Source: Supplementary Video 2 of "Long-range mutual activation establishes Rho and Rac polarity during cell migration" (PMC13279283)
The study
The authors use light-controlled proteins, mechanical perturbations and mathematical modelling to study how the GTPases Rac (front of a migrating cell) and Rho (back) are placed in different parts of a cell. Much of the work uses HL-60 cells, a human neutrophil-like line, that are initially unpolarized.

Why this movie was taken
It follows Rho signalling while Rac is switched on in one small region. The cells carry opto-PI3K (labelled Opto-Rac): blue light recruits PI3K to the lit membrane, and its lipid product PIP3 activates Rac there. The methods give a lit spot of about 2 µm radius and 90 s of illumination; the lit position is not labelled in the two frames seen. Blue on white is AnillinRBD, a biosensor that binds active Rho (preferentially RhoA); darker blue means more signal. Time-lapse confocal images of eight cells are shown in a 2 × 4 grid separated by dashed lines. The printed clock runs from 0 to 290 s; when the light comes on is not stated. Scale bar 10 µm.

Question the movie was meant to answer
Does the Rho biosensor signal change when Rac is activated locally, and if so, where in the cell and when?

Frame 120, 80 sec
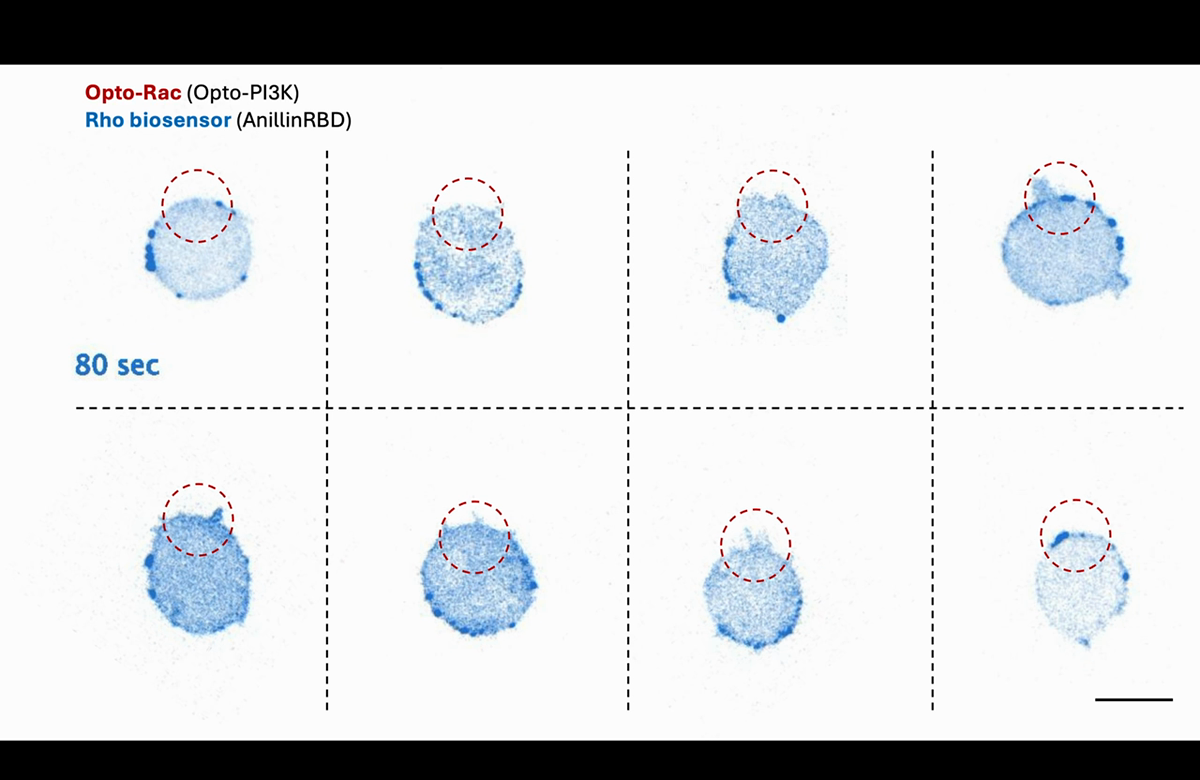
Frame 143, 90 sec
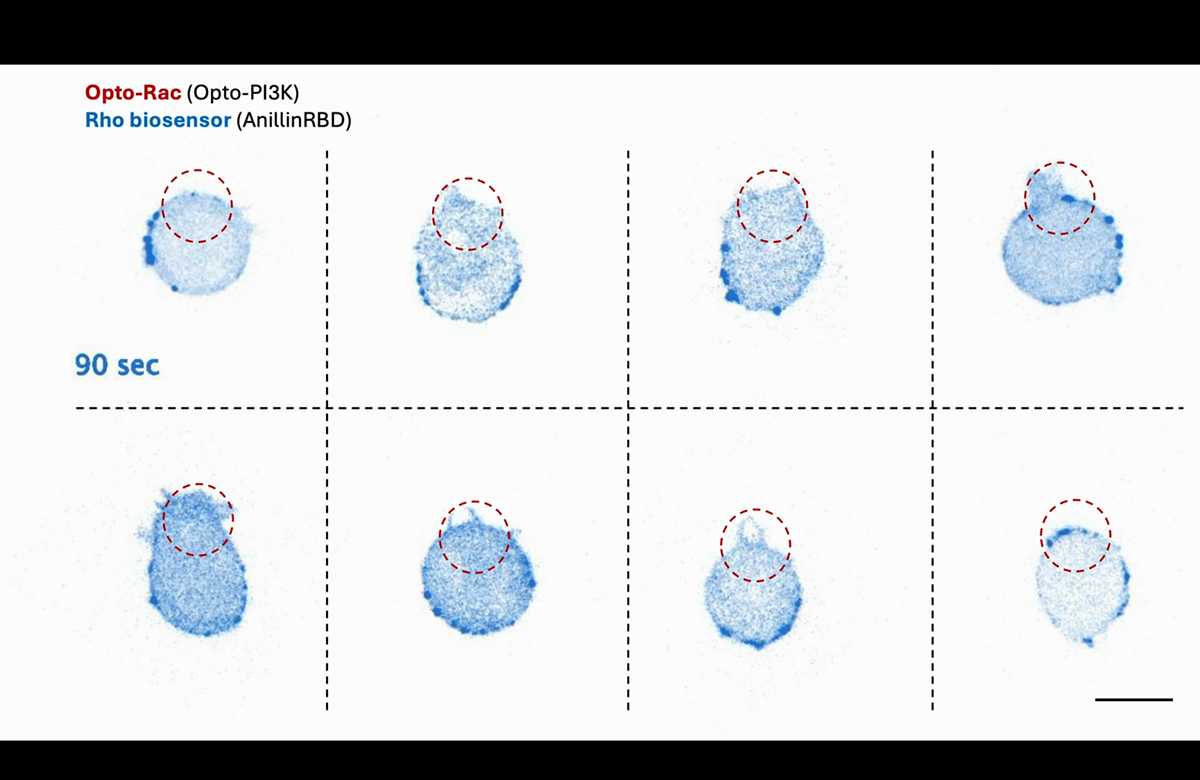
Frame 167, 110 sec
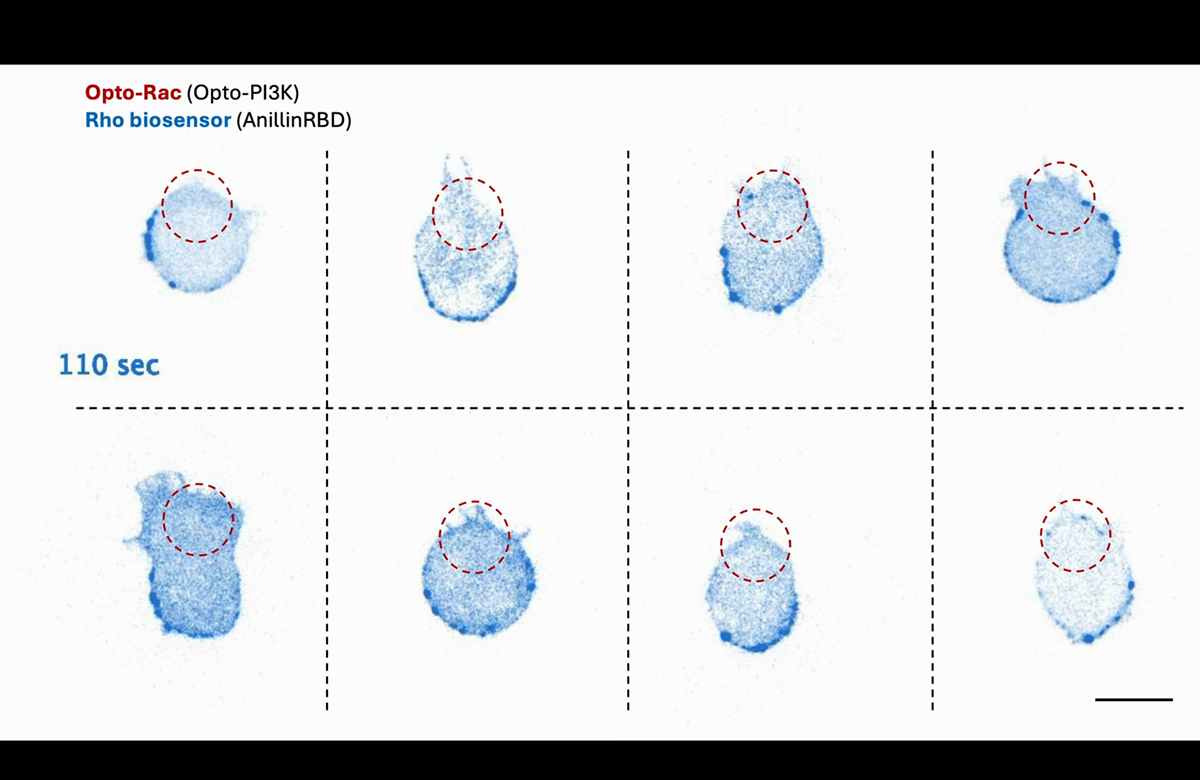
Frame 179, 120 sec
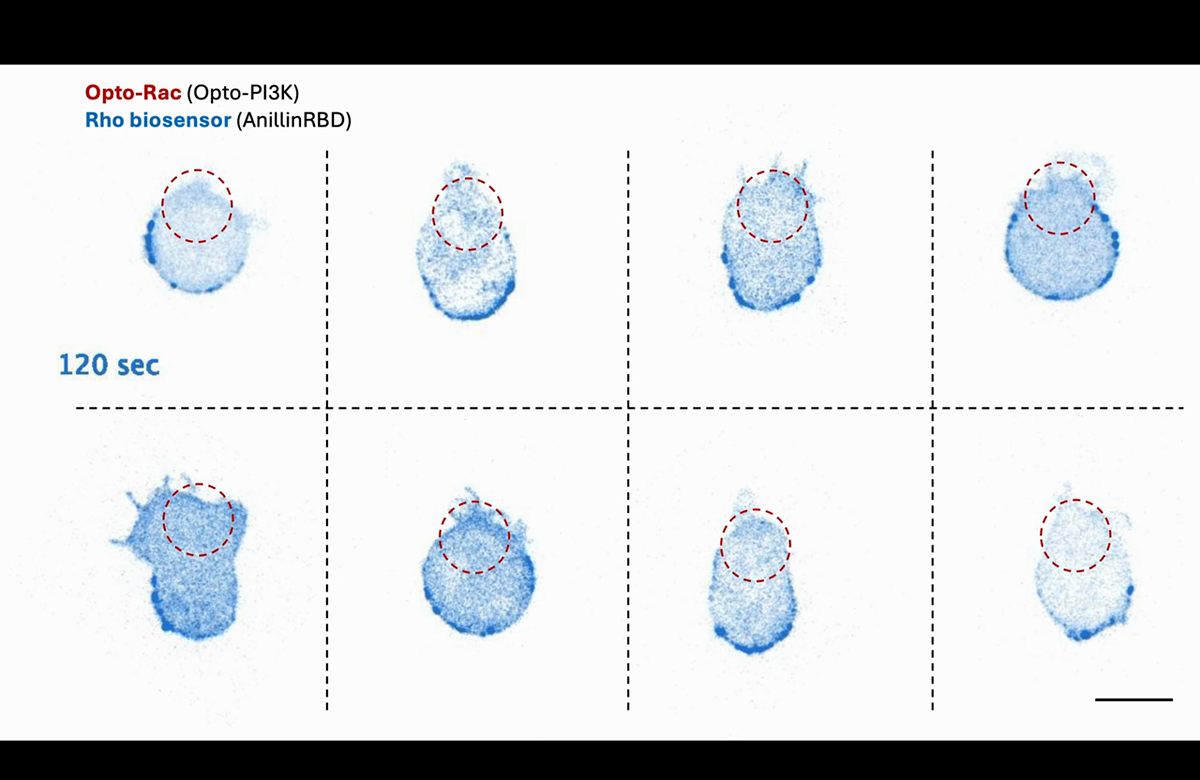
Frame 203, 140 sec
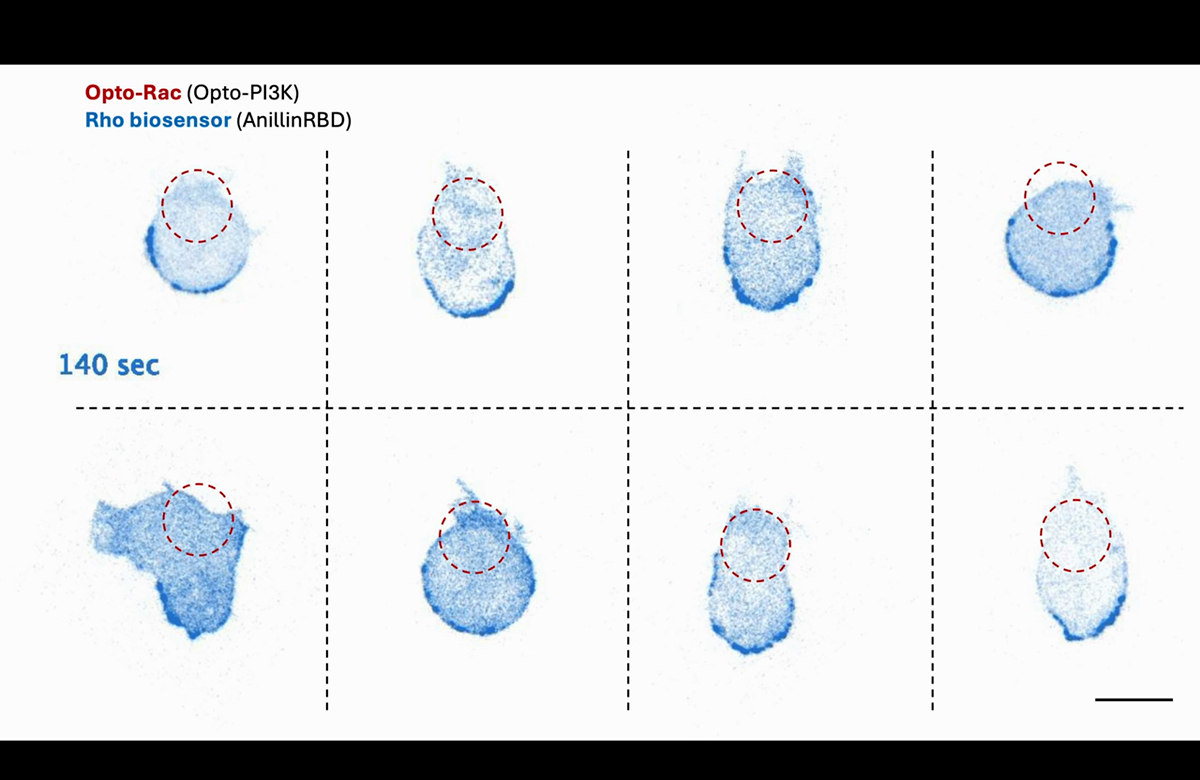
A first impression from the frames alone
Rear Rho may be swept backward along the flank instead of being switched on in place. Seen: in the last lower cell a Rho line lies on one mid-flank around 80-100 s, extends along the rear flank by 110 s and concentrates at the tail by 130-140 s, while the cluster in the target breaks up. The last upper and second upper cells also show flank signal before or alongside their continuous rear bands. Inference: rearward cortical flow driven by front actin assembly or rear contraction could carry Rho-rich patches to the rear, giving an apparent long-range activation without a separate messenger. New beads at the quiet rear pole of the first upper cell argue that in-place activation also occurs. Samples about 10 s apart cannot separate the two.

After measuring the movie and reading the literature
Some Rho spots drift rearward; most appears anew
When one side of a cell is made to push out, Rho spots already on the sides creep toward the back in a few of the eight cells filmed, but at the average speed measured this brings in only a minority of the Rho signal that builds up at the back.

First, what is missing. No actin or membrane marker, no photobleaching and no frames faster than 10 s are available here, so whether spot motion is cortical flow is untested.

When one side of these cells is lit to switch on Rac, active Rho rises on the far side. The reader asked whether that rise is Rho-rich cortex swept backward along the flanks. In the last lower cell the described sequence is there: flank dot and line, line along the rear flank, then a rear cap, while the lit cluster disappears. But a tail dot already existed before light, and this cell's spots drift no faster in light than before (1.34 against 1.78 um/min, few steps).

Across the eight cells, spots drift rearward in the lab frame above 1 um/min in four, above their own pre-light level in three, and in all five tracker settings in two. The group effect is weak: p=0.039 against pre-light (0.016-0.38 across settings) and p=0.15 against zero. Measured from the rear edge, seven of eight exceed pre-light, still p=0.15 against zero. The last upper cell is mostly misleading: its spots shift 8-9 um along the outline but hardly move in the lab frame while a side process retracts.

Does drift supply the rear? At mean speed, no: it covers at most 39% of rear gain in seven of seven gaining cells, and none in the first upper cell. Total cortical signal rose in eight of eight. Against this, the fastest steps would cover 58-126% in six of seven, so a large share is not excluded.

Osmotic shock raises cortical Rho in eight of eight cells, with little drift in the three well-tracked ones. One Rictor-knockout cell forms no continuous rear band, yet its dots drift rearward at 0.8-1.5 um/min, also before light. Drift is therefore neither absent from that control nor enough to make a band, in one cell.

In the paper, blebbistatin and Y-27632 leave the rear rise largely intact, so contraction-driven flow is not needed; flow driven by front actin assembly was not separated from protrusion itself. Its Rho kymographs are 43-cell averages that hide spots, and its model gives Rho no advection. I found no spot tracking in the parts read.

The nearest opened work, PMC5362241, models RhoA advection at epithelial junctions with an anillin-based sensor. What is left as new is small: a measured drift in a few opto-Rac HL-60 cells and a loose bound on its share. Local recruitment remains the best main explanation, at about 70%.

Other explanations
1. Transport alone, no rear activation: about 4%. For: converging tracks in r0c1 and r0c2, fast-step bound. Against: total cortical signal up in 8 of 8 cells, no inflow in r0c0, drug data.
2. In-place activation only, drift being shape change, coordinates or tracking noise: about 23%. For: 4 of 8 cells show no clear lab drift, r0c3 is largely this, r1c3 is no faster than before light, p=0.15 against zero, centroid-frame drift reverses when the front retracts. Against: r1c0's left spot moves 3.8 um rearward and 1.5 um across in 90 s; passive forward stretch would carry spots forward.
3. A travelling front of activation mimicking motion: about 15% as cause of the apparent drift (not exclusive of the above). 10 s sampling cannot exclude it.
4. Rotation or whole-cell shift: about 10% for the drifting cells. Both flanks converge in r0c1 and r0c2; in r1c0 and r1c3 one flank has only 5 and 3 steps.
5. Sensor released from the lit cluster and rebinding at the rear through the cytosol: about 25% as a contributor, not exclusive. Front loss before rear gain in r1c3 and r0c3 fits; total signal rises, so not a simple swap.

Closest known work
Nearest: PMC5362241 (opened by keywords, Priya 2017): active RhoA advected by actomyosin flow, in a model tested with an anillin-based RhoA sensor and Y-27632. Same idea and sensor family; differs: epithelial junctions, no Rac-induced polarity.
PMC13279283 (source, opened): same cells and rear rise; no spot tracking, model without Rho advection.
PMC9473612 (opened by keywords): rearward cortical flow of actin and myosin foci in Drosophila germ cells, RhoGEF2 at the rear. Differs: native migration, flow reduced by ROCK inhibition.
PMC9614430 (opened by keywords, review): theory of rearward flow advecting myosin in amoeboid cells.
PMC8595366 (opened by keywords, HL-60): rear myosin II/RhoA makes the rear refractory; no tracking of active Rho found.
De Belly 2023 (tension propagation): not in the open collection under the id tried, so not checked.
Left as new: only a measured rearward drift of Rho spots in a few opto-Rac HL-60 cells and a bound on its share of the rear gain.

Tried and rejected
1. Kymograph on normalized outline from the front: dramatic chevrons, partly made by front expansion and loss of a side process.
2. First segmentation failed in r1c3 after 130 s; redone in a check.
3. Centroid frame (8 of 8 positive) not used as the main measure; elongation moves the centroid.
4. Does drift precede the rear rise? Too noisy: 0.2-0.3 um per 10 s at 50-70 s, but similar values at 20-30 s before light.
5. Old-track attribution undercounts lost or merged spots.
6. My first by-eye statement that Rictor-KO dots stay in place did not survive measurement; withdrawn.

